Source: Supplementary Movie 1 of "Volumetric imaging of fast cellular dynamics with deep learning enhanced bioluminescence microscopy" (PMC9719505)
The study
The authors build a low-light microscope and combine it with neural networks to image dim luciferase-labelled samples, including C. elegans, zebrafish embryos and mouse embryonic stem cells, without excitation light.

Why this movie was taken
It tests a stress reporter in a living young adult C. elegans (bus-17 background, daf-16p::daf-16::GeNL). DAF-16, a FoxO transcription factor that responds to stress, is fused to mNeonGreen and NanoLuc luciferase, so its location can be followed by emitted light; the caption says the signal is in muscles and neurons. The worm is on an agar pad with the luciferase substrate and is kept at 37 °C during imaging. The movie appears to be the bioluminescence recording; the caption does not name the modality. Single panel, denoised with the authors' networks for display. False colour from blue through white to red, presumably low to high signal; no colour key is given. The printed clock runs from 0 to 870 s over 30 frames, about 30 s apart. Scale bar 50 µm.

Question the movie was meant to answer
Does the distribution of the DAF-16 signal within cells change during heat exposure, and if so, how, when and where?

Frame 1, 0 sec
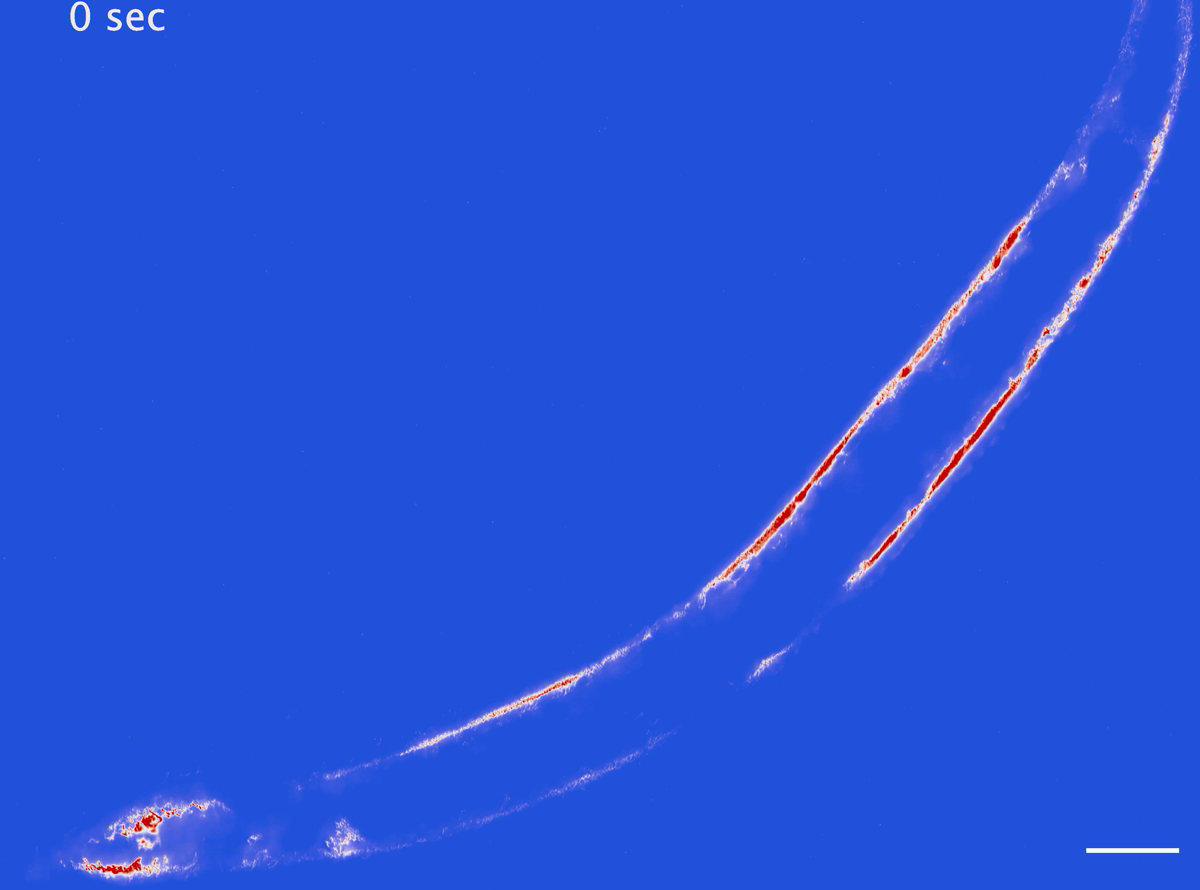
The stress-response system here is DAF-16 in the body-wall muscles and neurons of a young adult worm. In fed, unstressed worms, insulin-like signalling through DAF-2, PI3K and AKT is known to phosphorylate DAF-16, and 14-3-3 proteins then hold it in the cytoplasm. Heat can shift the balance of nuclear import and export so that DAF-16 accumulates in nuclei and drives protective genes. The experiment asks whether 37 °C does this, and in which cells first. The bus-17 cuticle defect probably helps the luciferase substrate get in.

At clock zero, DAF-16 lies mostly along the muscle cells, in two long bands flanking the dark body interior, consistent with a largely cytoplasmic pool. The brightest streaks run for tens of micrometres, too long to be single nuclei; they more likely reflect muscle cells that express more reporter, lie in better focus or are seen edge-on. A few compact spots about 5 µm across could be nuclei that already hold some DAF-16, but without a nuclear marker this stays open. At the tapered end, probably the head, bright clusters may include neurons. Because light output also depends on substrate supply, relocation must be judged by contrast within cells, rather than by brightness alone.

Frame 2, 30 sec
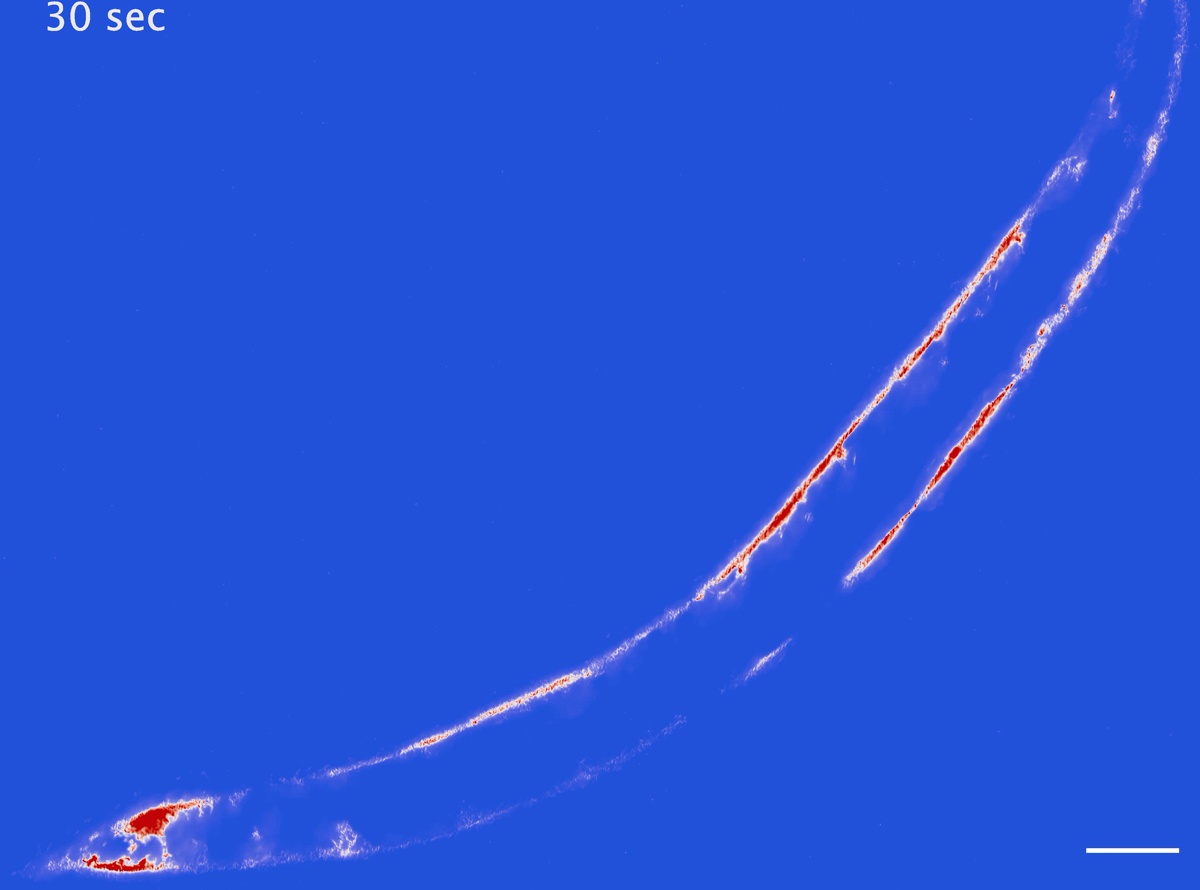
DAF-16 has not clearly moved into nuclei after 30 s: in the body-wall muscles it still fills long stretches of both bands, as expected if most of it remains cytoplasmic. Several compact spots from clock zero have faded or merged into streaks, which weakens my suggestion that they were nuclei already holding DAF-16; a nuclear pool should persist as a discrete body in the same cell. One oval swelling can just be made out inside a streak, too faintly to call.

The clearest change is in the head, where the patchy cluster on one side becomes a continuous bright mass and its neighbour also fills in. New reporter could hardly be made and mature this fast. A body-wide rise in substrate is unlikely too, because the muscles dim by about 7% while the head brightens by about 30%. Head movement into focus, or substrate reaching the head later than the body, fits better. The head outline also shifts slightly, favouring movement. Along one muscle band, short spurs now point inward. They may be muscle arms or parts of the muscle belly brought into view as the live worm contracts or rolls, but this frame cannot distinguish these.

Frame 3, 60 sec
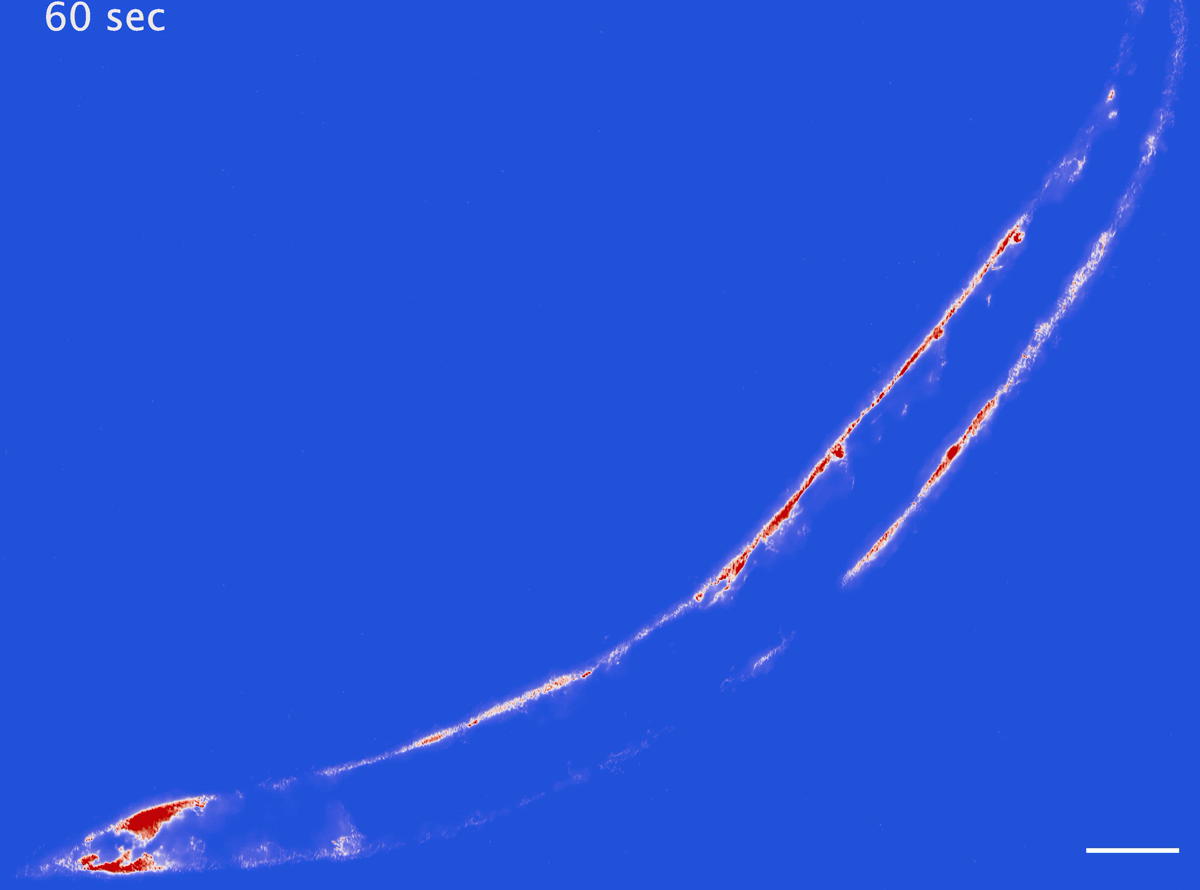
DAF-16 may now be starting to concentrate in muscle nuclei. In one muscle band, an oval body already faintly visible at 30 s keeps its brightness while the cytoplasm on both sides dims, so contrast rises within the same cell. On the opposite band, three inward bumps sharpen into compact spots about 5 µm across, while parts of the adjoining streak thin. They sit roughly 65–85 µm apart on the inner face, where muscle nuclei lie in the belly beneath the contractile fibres, and the spacing fits one nucleus per cell. These bumps include spurs I suggested were muscle arms; nuclei now seem likelier for them.

Heat is probably tipping DAF-16 traffic toward import, which needs only existing protein. However, a neighbouring muscle stretch dims without showing a nucleus, so focus or falling light output could contribute; persistence of the spots will be the test. The head masses change little, giving no clear sign of relocation there.

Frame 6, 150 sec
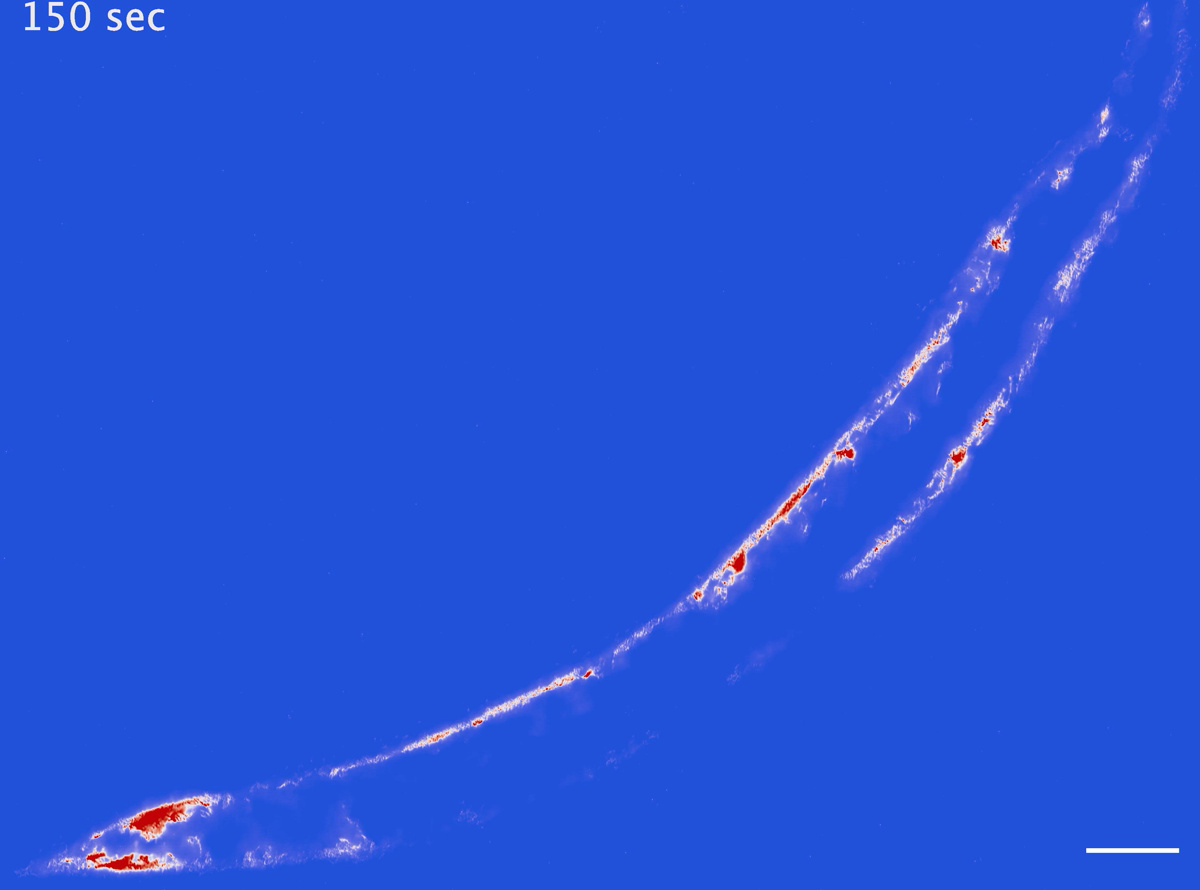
DAF-16 is holding in several muscle nuclei. Up to 120 s, while the body is nearly still, the oval body and the three spots on the inner face of the opposite band stay put in the same cells and hold or gain slightly, so the spots have passed the persistence test for discrete compartments. The flanking cytoplasm of the oval barely changes, by less than a tenth, so further import over this minute is not demonstrated, and both bands still hold much cytoplasmic DAF-16. Nearer the head, an irregular patch also condenses into a compact body by 150 s, possibly another nucleus.

Between 120 and 150 s the worm moves, and its muscles evidently can still contract. In one band, the two outer spots draw together from about 151 to 139 µm, an 8% shortening of that stretch of muscle, while the midbody bends sideways by about 5 µm, in opposite senses along its length. The bands broaden and turn patchy, the spots become ragged and the middle one can no longer be picked out. Contraction and motion during exposure explain this better than nuclear export, and make the sudden cytoplasmic dimming unreliable as evidence of import. The head again shows no clear relocation.

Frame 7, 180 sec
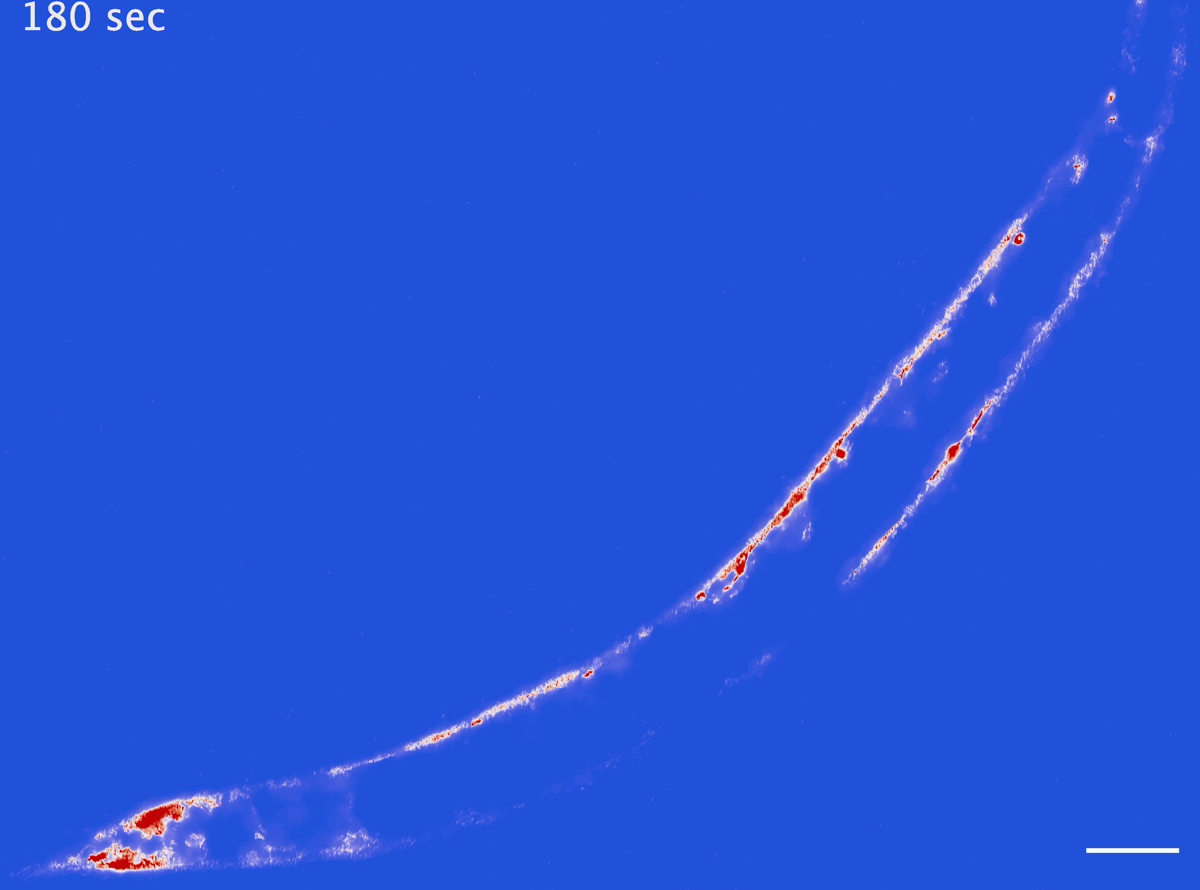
DAF-16 is still concentrated in several muscle nuclei, and the cells show it more clearly now that the contraction has reversed. The stretch of muscle that shortened is back to about 151 µm, the midbody has returned to within about 1 µm of its place at 120 s, and both bands narrow to sharp lines. The ragged spot farthest from the head resolves into a round body about 6 µm across, bulging from the inner face of its muscle, with a paler centre. That shape suits a nucleus whose nucleolus excludes DAF-16, as transcription factors often are, though one frame of denoised data cannot prove it. The spot nearer the head also rounds up, while the middle one stays poorly defined.

On the opposite band, the oval persists and its flanking cytoplasm brightens again in part. This supports reading much of the dimming at 150 s as a movement effect, and shows that much DAF-16 remains outside nuclei. The body I suggested as another nucleus nearer the head now stretches into an irregular streak, weakening that identification. The head shows no clear relocation.

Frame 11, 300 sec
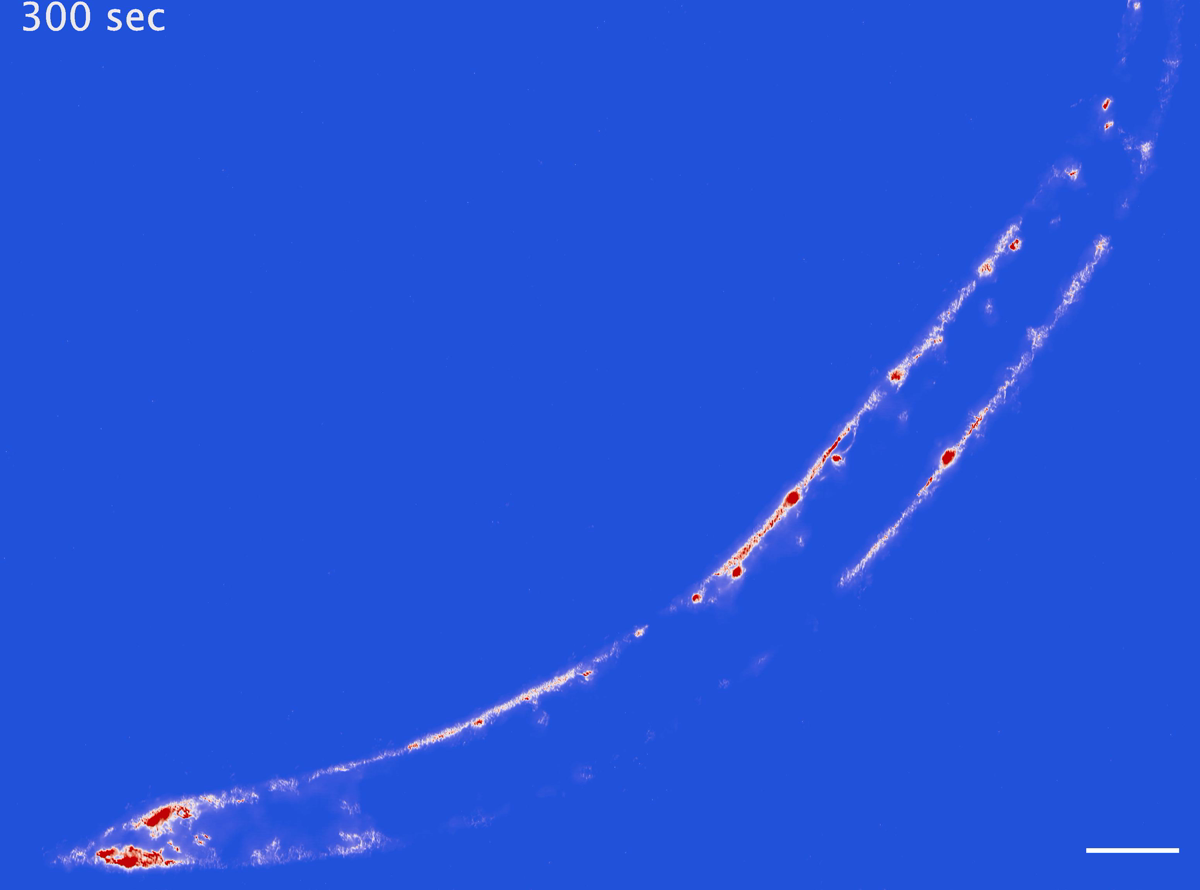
DAF-16 is concentrating in the nuclei of more muscle cells. The midbody shifts by no more than about 2 µm, so movement no longer explains the contrast well. A long bright streak in one band condenses by 240 s into an oval about 9 µm long and keeps that shape. The irregular body nearer the head, which I had come to doubt, rounds up and persists, making a nucleus likely again. Another body firms up by 300 s, and a fainter one begins to stand out from 270 s. The cytoplasm beside the new oval thins only slightly. The earlier oval in the opposite band stays bright while one flank loses about a quarter of its signal and the other ends nearly unchanged.

Some of these bodies lie only 30–35 µm apart, which fits the two rows of muscle cells in each quadrant [PMC3096668]. The staggered timing could mean that import overtakes export cell by cell, but cells in the two rows may also differ in focus. Both bands still hold cytoplasmic DAF-16. The head masses merely fragment slightly, while the head draws back toward the body by roughly 5 µm, so the front of the worm is shortening even though the midbody is still.

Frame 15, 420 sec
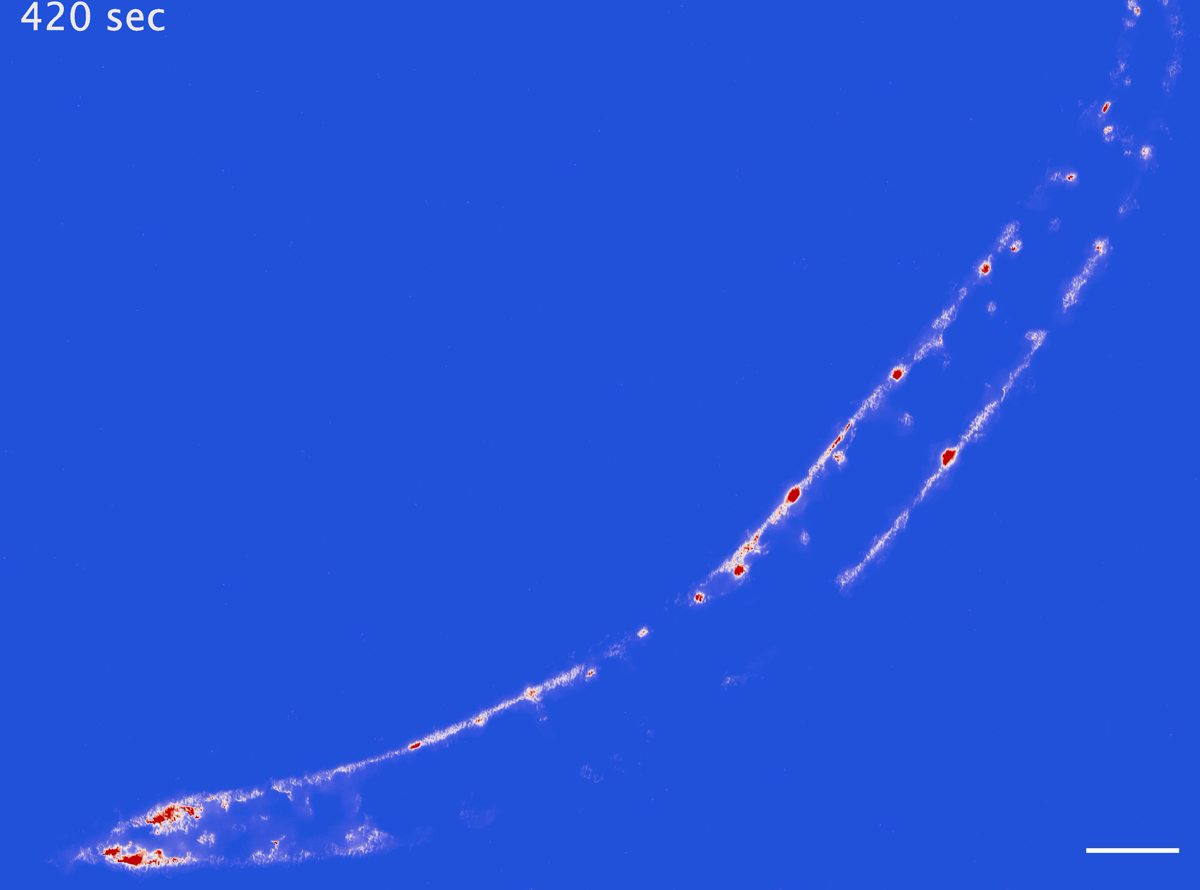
DAF-16 is still shifting from cytoplasm to nucleus in several muscle cells, though not in all. In a cell far from the head, the faint body I noted by 300 s becomes compact and bright by 360 s and stays so, while the adjoining cytoplasm thins into patches. A nearer body also fills in and holds. Both large ovals, one in each band, stay bright as the cytoplasm beside them fades. A general fall in light would dim nuclei too, so this contrast favours net import, with cytoplasmic DAF-16 probably feeding the nuclear pool. Closer to the head, small bodies also stand out more along the muscle band.

Two inner-face spots that I read as early nuclei instead fade, and the middle one remains vague. They may be leaving focus or retaining less DAF-16, so they no longer support steady accumulation in those cells. The head masses shrink and break up slightly without resolving into clear nuclei, so neuronal relocation stays unproven.

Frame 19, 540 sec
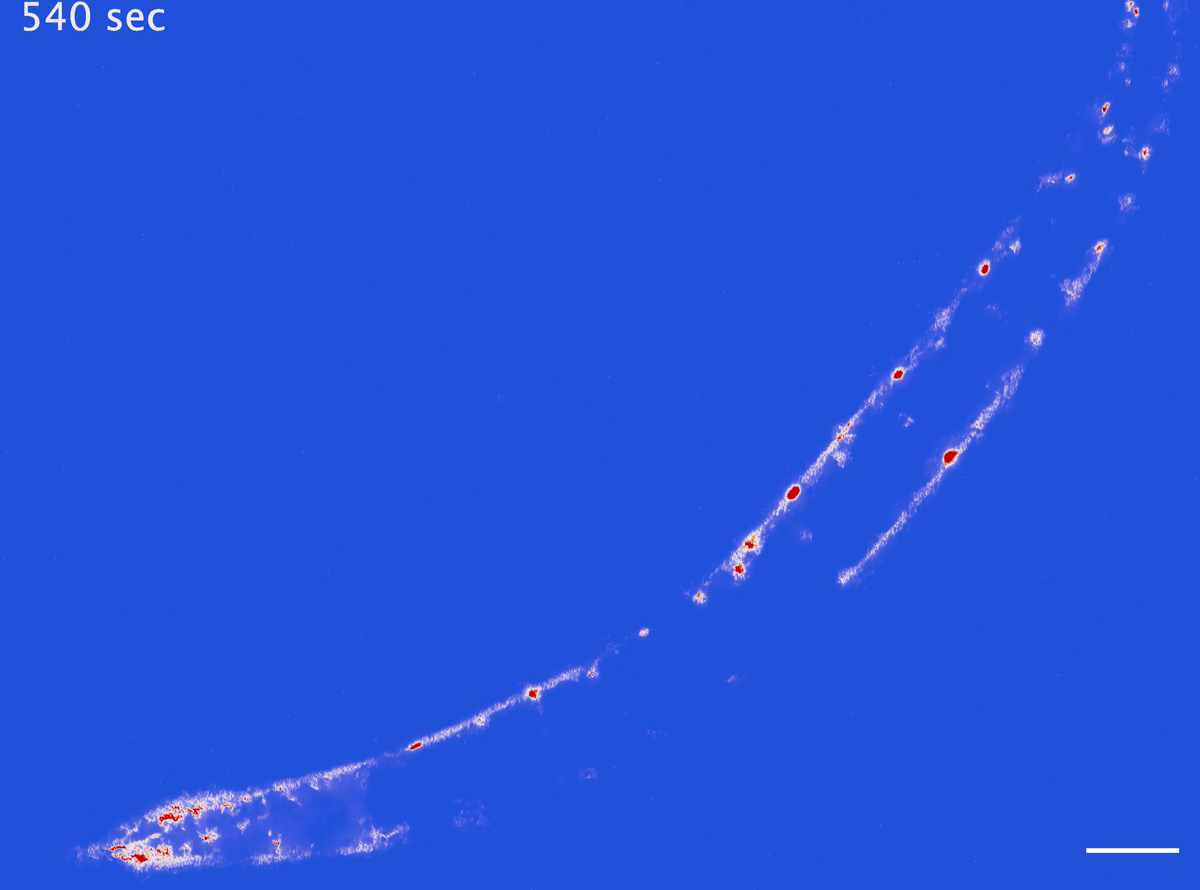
DAF-16 distribution in the muscle cells that responded earlier changes little now, perhaps because import is nearly balanced by export. The large ovals in both bands and the two compact bodies farther from the head keep their place and roughly their size for two minutes. The ovals already sit at the top of the display range, however, so a further rise inside them could be hidden.

A few cells still seem to be catching up. Beside the irregular body nearer the head, a diffuse patch gathers into a second compact body from about 450 s, and a small body farther toward the head grows brighter and rounder by 540 s. In the opposite band, one body stands alone as the cytoplasm beside it thins. Much cytoplasmic DAF-16 nevertheless remains, so relocation is incomplete.

Light output is not steady, which limits this reading. Between 480 and 510 s the whole worm brightens by about 15% and the head by about 27%, with the midbody still. Substrate supply or oxygen could fluctuate this way, and part of the gain in the fainter bodies may follow from it. In the head, the bright masses break into smaller pieces and small spots appear between them. These could be neuronal nuclei, but the brightening, head movement or focus could do the same.

